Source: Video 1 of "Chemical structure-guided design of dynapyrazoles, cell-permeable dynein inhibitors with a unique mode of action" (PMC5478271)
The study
The authors design and test small molecules intended to act on cytoplasmic dyneins, motor proteins that carry cargo towards microtubule minus-ends. One of their cell assays films intraflagellar transport, the movement of cargo along the primary cilium, in living mouse kidney cells (IMCD3, inner medullary collecting duct).

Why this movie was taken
It is a solvent control, with 0.3% DMSO and no test compound, for comparison with cells given a compound. The cells stably express mNeonGreen-IFT88, a fluorescently tagged intraflagellar transport protein, shown here as white on black. They were kept in low serum (0.2% FBS) for 24 h to promote cilium formation. Single panel, spinning disk confocal, 100x objective, 2 frames per second; the printed clock (min:sec) runs from 00:00 to 01:00. Scale bar 3 µm. The authors' convention is that the wider end of a cilium is its base; the ends are not labelled in the frames. Many frames in the file are repeats.

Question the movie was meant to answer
Without any test compound, how does the IFT88 signal in the cilium behave over one minute, including any movement, its direction and its speed?

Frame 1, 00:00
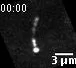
A kidney epithelial cell carries a single primary cilium, a sensory projection built on nine microtubule doublets that grow from a basal body with their plus-ends toward the tip. The cilium makes no protein of its own, so intraflagellar transport (IFT) supplies it. From other work, kinesin-2 hauls IFT trains to the tip, where they are remodelled, and dynein-2 brings them back. IFT88 belongs to the IFT-B complex of these trains, so mNeonGreen-IFT88 marks trains travelling both ways, along with any stationary pool. This solvent control should show how that two-way traffic runs with dynein-2 uninhibited.

At the start, the cell has a cilium about 5 µm long, judged by its IFT88 signal. IFT88 is most concentrated in a broad spot about 1 µm wide at one end, which by the authors' convention is the base; this is probably the pool docked around the basal body, where trains assemble. Just beyond it, a bright stretch with two unequal swellings probably holds one or more trains in the proximal cilium. After a dim gap, fainter beads roughly 0.9 µm apart continue to the tip, so IFT88 is spread unevenly along the shaft, without a large tip accumulation. One frame cannot tell moving trains from paused ones, or give their direction.

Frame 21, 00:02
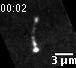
IFT trains are moving in this cilium, and the distal shaft appears to be delivering IFT88 to the tip. The bead that lay about 0.8 µm short of the tip merges with the tip signal by 00:01, leaving one compact, brighter spot and a dimmer shaft behind it. If this is one train, it covered that distance in about 1.5 s, roughly 0.5 µm/s, in the range reported for kinesin-2-driven anterograde IFT in mammalian cilia. Trains probably pause at the tip for remodelling before returning.

Near the base, the two swellings blur into one patch that stays about 1.4 µm out for most of the interval, which suggests paused or crossing trains. By 00:02 the patch has split: a fainter part lies about 2 µm from the base, probably leaving toward the tip, while the brighter part lies about 1 µm out, either held there or returning by dynein-2. The basal pool barely changes, as expected of a reservoir.

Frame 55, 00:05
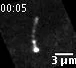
Dynein-2 is probably returning IFT88 to the base while the tip unloads. The brighter proximal patch, which I could not assign a direction, moves from about 1 µm out to roughly 0.6 µm by 00:03, then merges with the basal pool. That is about 0.4 µm/s toward the base, in or near the reported range for mammalian retrograde IFT. The fainter part, which I guessed was leaving for the tip, instead stays about 2 µm out until 00:03.

The tip brightens until about 00:03, starts trailing signal toward the base by 00:04, and by 00:05 is dimmer and elongated. Its trains have probably been remodelled and released as smaller retrograde trains, although a focus change at the tip could also dim it.

By 00:04 a new patch lies 1.3 µm from the base, and by 00:05 it is bright and compact. It could be a freshly launched anterograde train, the fainter train moving back, or both meeting.

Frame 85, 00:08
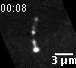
Dynein-2 is probably carrying IFT88 released at the tip back down the shaft, where it meets a kinesin-2-driven train coming the other way. The tail seen at 00:05 separates into a bead about 0.7 to 0.8 µm from the tip at 00:06 and 1.1 µm from it at 00:07, moving toward the base at about 0.4 µm/s. The separation supports release over a focus change, and the tip is left compact and dim.

Meanwhile a bead about 2.3 µm from the base at 00:06 moves out to about 2.8 µm by 00:07 and 3.1 µm late in 00:07, roughly 0.45 µm/s toward the tip. The two beads run together at 00:08 into one bright, stretched patch, so opposing trains probably met in mid-shaft. Late in 00:08 a bright spot remains about 2.9 µm from the base, with a fainter bead about 1.5 µm short of the tip, which may be the outgoing train starting to emerge on the far side.

The patch 1.3 µm from the base stays put and dims slightly, making a continuously moving, freshly launched train unlikely. A paused train or a patch refilled by passing traffic fits better. The basal pool holds steady.

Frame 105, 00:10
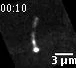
The mid-shaft cluster is dispersing in both directions, which supports the idea that opposing trains had met there. The fainter bead beyond it moves toward the tip, from about 1.5 µm short late in 00:08 to about 0.9 µm by late 00:09 and 0.7 µm by 00:10, roughly 0.4 µm/s, as expected of the kinesin-2-driven train continuing outward. By late 00:10 it has become a dim streak reaching the tip, which has not brightened, so arrival and release may overlap.

The bright spot 2.9 µm from the base stretches along the cilium at 00:09 and then shifts toward the base as a remnant, reaching about 2.7 µm at 00:10 and 2.4 µm late in that second, roughly 0.4 µm/s. It is probably the returning train, moved by dynein-2. The two trains emerge at about the speeds they had before meeting, which fits passing better than a collision that stopped either one, although a reversal of both would look the same.

The patch near 1.3 µm persists and brightens slightly, perhaps fed by returning IFT88, while the basal pool stays steady.

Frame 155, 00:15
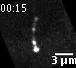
Dynein-2 now appears to carry IFT88 away from the tip in the clearest retrograde run so far. The distal streak shortens and the tip brightens briefly around 00:12, consistent with kinesin-2 delivery. A bead then separates as the tip dims, moving from about 0.9 µm from the tip to 1.4 µm by 00:14 and 1.8 µm by 00:15, about 0.3 to 0.4 µm/s overall. It departs within a second of the brightening, so either remodelling was quick or this train was already waiting nearby.

Nearer the base, the mid-shaft remnant fades into the 1.3 µm patch, which becomes bright and compact by about 00:12, supporting my guess that returning IFT88 feeds it. Signal then extends outward from about 2.1 to 2.6 µm between 00:13 and 00:14, probably an anterograde train at roughly 0.5 µm/s. It may have met the returning bead, which is brighter at 00:15.

By 00:15 the patch sits slightly closer to the base and the basal pool bulges toward it, from either returning or newly entering material.

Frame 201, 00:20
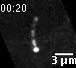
Kinesin-2 is now probably delivering IFT88 to the tip, as the mid-shaft spot separates in a way that supports a meeting of opposing trains at 00:15. The outgoing train, which left the proximal patch after 00:13, keeps going: its bead lies about 1.6 µm short of the tip at 00:16, 1.1 µm at 00:17 and 0.9 µm late in 00:17. It joins the tip signal during 00:18, and the tip more than doubles in brightness by late 00:19. From patch to distal shaft it keeps a nearly steady 0.5 to 0.6 µm/s, the clearest anterograde run so far.

The rest lags behind as a bead about 1.9 µm from the tip late in 00:17 and 2.1 µm at 00:19. It is probably the returning dynein-2 train, slower than before the meeting, so it may have paused.

Near the base, the patch lengthens outward and a second spot stands about 1.8 to 2.0 µm out late in 00:18 and at 00:19, probably another outgoing train. By 00:20 that spot is gone and two close beads lie 2.6 and 3.1 µm from the base, so this train has probably reached the returning one. Which bead is which cannot yet be told. The patch left behind is dimmer, and the basal bulge has rounded up without visible depletion of the pool.

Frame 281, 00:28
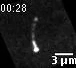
The trains that had met mid-shaft are separating, and kinesin-2 probably takes one toward the tip, where it slows before arriving. A bead 1.7 µm short of the tip late in 00:20 reaches 1.3 µm at 00:21, then creeps to about 0.9 µm by 00:24 (roughly 0.2 µm/s). It lines up with the spot that stood 2.0 µm from the base at 00:19, so it is probably the second outgoing train, and the bead nearer the base at 00:20 was then the returning one. Faint signal stays about 3 µm from the base, so some IFT88 may have paused there.

Between 00:22 and 00:24 the tip dims while the slowed bead brightens, so released material probably joined it. Dynein-2 then appears to carry a train away from that bead in the clearest retrograde run so far: signal parts from it late in 00:24 and lies about 3.6 µm from the base at 00:25, 3.1 µm at 00:26, 2.75 µm at 00:27 and 2.25 µm at 00:28, a steady 0.45 µm/s.

The rest of the bead holds near the tip until 00:25, then becomes a streak reaching a compact tip by 00:26. The tip is brighter by 00:28, consistent with delivery. The proximal patch persists and forms a continuous bright neck with the basal pool by 00:28, before this returning train reaches it, so that IFT88 came from elsewhere.

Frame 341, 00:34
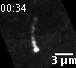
Kinesin-2 is probably carrying another train outward from the proximal cilium, while the tip is being unloaded. After 00:31 a bead separates from the proximal signal and lies about 2.5 µm short of the tip at 00:32, 2.0 µm at 00:33 and 1.6 µm at 00:34, a fairly steady 0.4 to 0.5 µm/s. It has not arrived, so it cannot have fed the tip.

The tip peaks at 00:29 and is dimmest at 00:34. Signal 1.3 µm from it at 00:29 drifts baseward to 1.5 µm by 00:30, and another bead appears 1.1 µm away at 00:33, probably released material moved by dynein-2. That bead may have met the outgoing one by 00:34, which leaves identities uncertain.

The returning train from 00:28 joins the proximal neck by 00:29, and the neck is thickest at 00:30, so returning IFT88 probably contributes. The neck then breaks into spots and extends to about 2 µm from the base, perhaps another departure, while the basal pool stays steady.

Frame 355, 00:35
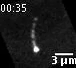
Kinesin-2 is probably moving another train out of the proximal cilium, which supports the departure I suggested at 00:34. The bright patch 1.3 to 1.4 µm from the base dims, leaving a thin neck, while a spot about 2.1 µm out brightens and reaches about 2.3 µm by 00:35. That last step fits roughly 0.4 to 0.5 µm/s, but rests on only one or two exposures. The basal pool stays steady.

In the distal half, the single bead of 00:34 separates within half a second into two, about 1.1 and 1.6 µm short of the tip, which supports the meeting I suggested there. The nearer one is probably the earlier outgoing train, now past the meeting. The other moves to about 1.9 µm and then 2.1 µm from the tip by late 00:35. It is probably the bead released near the tip at 00:33, carried back by dynein-2 at roughly 0.3 µm/s overall, and it now lies only about 0.7 µm from the next outgoing train.

The earlier outgoing train then stalls about 1.0 µm short of the tip and dims without clearly brightening it, so delivery is not established.

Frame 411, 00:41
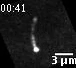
The two trains that were closing on each other at 00:35 have probably met and passed, each continuing with its own motor. Their beads combine about 2.9 µm from the base by 00:36 and hold there for about 2 s, longer than a simple crossing at these speeds would need, so one or both may have paused, or further trains may have joined.

Kinesin-2 then probably carries a train outward: a bead lies 1.4 µm short of the tip at 00:38 and 0.9 µm short at 00:39, about 0.5 µm/s. It becomes a streak reaching the tip by 00:40, and the tip is brighter at 00:41, consistent with delivery.

The remaining mid-shaft signal stretches, then shifts to about 2.4 µm from the base at 00:40 and 2.0 µm at 00:41, roughly 0.4 µm/s, suggesting dynein-2 return. The proximal neck lengthens into a beaded stretch as it arrives, although newly entering trains could also contribute. A faint bead about 1.6 µm from the tip has no clear direction, and the basal pool stays steady.

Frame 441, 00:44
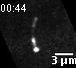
Kinesin-2 and dynein-2 traffic are probably converging in the proximal cilium. The IFT88 signal 2.0 µm from the base at 00:41 draws in to about 1.4 µm by 00:42, roughly 0.6 µm/s and in line with the dynein-2 return I suggested. It then stops and brightens there instead of reaching the base. A smaller spot shifts from about 0.7 to 0.9 µm out and joins it, leaving a dimmer neck by 00:44. This is probably an entering train, so the bright spot may hold both returning and new material. It lies near the place where IFT88 has gathered repeatedly, which suggests a favoured pausing site.

The faint distal bead now shows a direction: it moves from about 1.6 to 1.2 µm short of the tip by 00:42, roughly 0.4 µm/s, probably with kinesin-2, then slows near 1.0 µm. The tip dims while signal connects it to a bead 1.2 µm away, consistent with release meeting stalled incoming material. Delivery is not established, and the basal pool stays steady.

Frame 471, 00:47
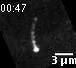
The proximal cluster is breaking up, probably sending IFT88 outward with kinesin-2 as dynein-2 returns material from the distal cilium. The patch about 1.4 µm from the base stretches until its leading edge lies about 2.2 µm out at 00:45. It then dims, and by 00:47 the proximal half is a chain of beads reaching about 2.8 µm. A weaker remnant stays near 1.3 µm, supporting a favoured pausing site that releases material in portions.

Near the tip, a bead separates and moves from about 1.0 to 1.4 µm from it by 00:45, then 1.75 µm by 00:46, roughly 0.5 µm/s overall. This supports the release I suggested at 00:44, although some stalled incoming IFT88 may have travelled with it. A second faint bead appears about 1.0 µm from the tip at 00:46, perhaps another release.

The 2.8 µm bead could be the outgoing front, the returning train or both meeting. The basal pool stays bright and bulges toward the neck by 00:47, from either entry or return.

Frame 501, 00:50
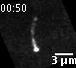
Kinesin-2 and dynein-2 trains have probably met again, this time in the distal half of the cilium. The bead about 2.9 µm from the base at 00:47 moves outward to about 1.6 µm short of the tip by 00:48, roughly 0.6 µm/s, which favours the outgoing front I listed as one possibility. The second bead released near the tip, about 1.0 µm from it at 00:47, approaches from the other side, to about 1.4 µm late in that second, so the two probably merge. The combined bead brightens and holds until 00:49, then stretches and lies about 2.0 µm from the tip by 00:50, roughly 0.5 µm/s toward the base, probably a train moved by dynein-2. Fainter signal persists nearer the tip, which does not brighten lastingly, so delivery is not established.

A following bead about 2.6 µm from the base at 00:48 seems to drift back to about 1.9 µm, closing the gap to the neck; it could be the first returning train resuming. By 00:50 the neck is a continuous taper reaching about 1.7 µm, consistent with retrograde arrival, though newly entering trains could contribute. The basal pool stays bright and its bulge shrinks.

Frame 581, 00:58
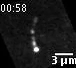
Kinesin-2 is probably carrying two trains outward while dynein-2 returns IFT88 to the proximal cilium. The mid-shaft train I called retrograde at 00:50 has split into two close beads by 00:51, 2.1 and 2.5 µm from the tip, so it probably held material bound both ways. One bead is then about 1.6 µm short of the tip at 00:52, pauses there for about a second, and lies 1.2 µm short at 00:54, 0.9 µm at 00:55 and 0.6 µm at 00:56, about 0.3 µm/s overall. By 00:58 it has blurred into an elongated, dim tip, so arrival, release or both are possible.

The other bead probably became the spot about 2.2 µm from the base at 00:52, which closes on the patch near 1.4 µm at about 0.4 µm/s and merges with it by 00:55, again at the favoured pausing site. The patch then extends to 2.3 µm at 00:56, and a compact bead lies 3.1 µm out at 00:58, roughly 0.4 µm/s, probably an outgoing train, although returning material may have brightened it. The basal pool stays steady.

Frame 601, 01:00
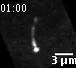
Opposing trains have probably met and are separating in mid-shaft. The compact bead about 3.1 µm from the base stretches by 00:59 into two lobes, about 1.6 and 2.2 µm short of the tip. The leading lobe has advanced about 0.4 µm in about 1 s, consistent with kinesin-2, while the rear lobe may be paused or dynein-2-driven. Faint signal between tip and bead at 00:58 disappears as the bead stretches, so released IFT88 may have joined it. By 01:00 a dim streak blends toward the neck, and the tip is compact but no brighter, so delivery is not established. The proximal spots fuse into a taper, from either return or entry.

Over the minute, IFT88 in this untreated cilium moved both ways, mostly at 0.3 to 0.6 µm/s, in runs broken by pauses and meetings, a few of which spanned about half the cilium. The tip filled and emptied without lasting accumulation, as expected if dynein-2 keeps returning trains, and the basal pool stayed steady. Individual identities remain uncertain.

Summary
The cell maintains its primary cilium by intraflagellar transport. From other work, kinesin-2 carries trains to the tip and dynein-2 returns them. Here, mNeonGreen-IFT88 marks the trains but not their motors, so I infer motor identity from direction. IFT88 stays concentrated at the presumed base, while dimmer, uneven signal along the shaft rearranges throughout. Outward movement was clearest at 00:13–00:18, when one train ran from the proximal patch almost to the tip, and recurred at 00:31–00:34, 00:38–00:39 and 00:55–00:58. Baseward movement was clearest at 00:24–00:28 and recurred at 00:05–00:07, 00:12–00:15 and 00:44–00:47. Beads repeatedly merged and separated along the shaft (00:08–00:10, 00:15–00:17, 00:19–00:21, 00:33–00:35, 00:36–00:41, 00:58–01:00), probably as opposing trains met and passed. Reversal of both would look the same, but in Chlamydomonas reversals before the tip are very rare [PMC5662288]. IFT88 also gathered repeatedly about 1.3–1.4 µm from the base. The tip brightened around 00:03, 00:19, 00:29 and 00:42 but dimmed each time, as expected if delivery is balanced by return. The basal pool looked steady, though it is probably too bright on display to reveal small changes.

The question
Largely answered for this cilium. Without test compound, IFT88 moves in both directions, mostly at about 0.3–0.6 µm/s, interrupted by pauses and merging. Outward movement is best shown at 00:13–00:18 (0.5–0.6 µm/s) and baseward movement at 00:24–00:28 (about 0.45 µm/s). Over the whole minute, tracks along the shaft line up best at about 0.5 µm/s outward and 0.4 µm/s baseward, close to the 0.4–0.46 µm/s reported in both directions for other IFT proteins in IMCD3 cells [PMC4171540]. Ongoing two-way traffic and the absence of lasting tip accumulation are clear. Speeds are approximate: positions are sampled every 0.5 s, and identities are lost when beads meet. I cannot say whether the two directions really differ in speed or frequency. Direction relies on the wider end being the base. One cilium cannot represent the control population: another control cilium from the study keeps a bright tip for the full minute, while also showing two-way tracks. Kymographs from many cilia are needed.

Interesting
1. IFT88 repeatedly gathers about 1.3–1.4 µm from the base, where the signal more than doubles and falls again (high near 00:13, 00:31, 00:44 and 00:52; low near 00:37 and 00:49). The rises follow the arrival of returning trains, and outgoing trains often appear within a few seconds. This could be a favoured pausing site, a specialised proximal compartment, or a place where some IFT88 turns round before reaching the base. Recurrence is fairly certain; the cause is not, and the other control cilium shows no such patch. Co-image transition-zone and inversin markers, and measure pause positions across many cilia.

2. Most meetings resolve within about a second, but the merged bead at 00:36–00:38 persists for about 2.5 s, longer than simple crossing should take. Opposing trains may sometimes hinder each other, or additional trains may join. Confidence is low, because single trains are unresolved. Faster imaging with sparse photoactivatable IFT88 would separate these possibilities.

3. The tip ends about half as bright at 01:00 as it began, while the rest of the shaft keeps its signal. General bleaching therefore cannot explain it alone; a changing balance of delivery and release, or the tip tilting out of focus, could. The dimming is clear; its cause is uncertain. Z-stacks with a stable ciliary membrane marker, plus tip photobleaching recovery, would test this.

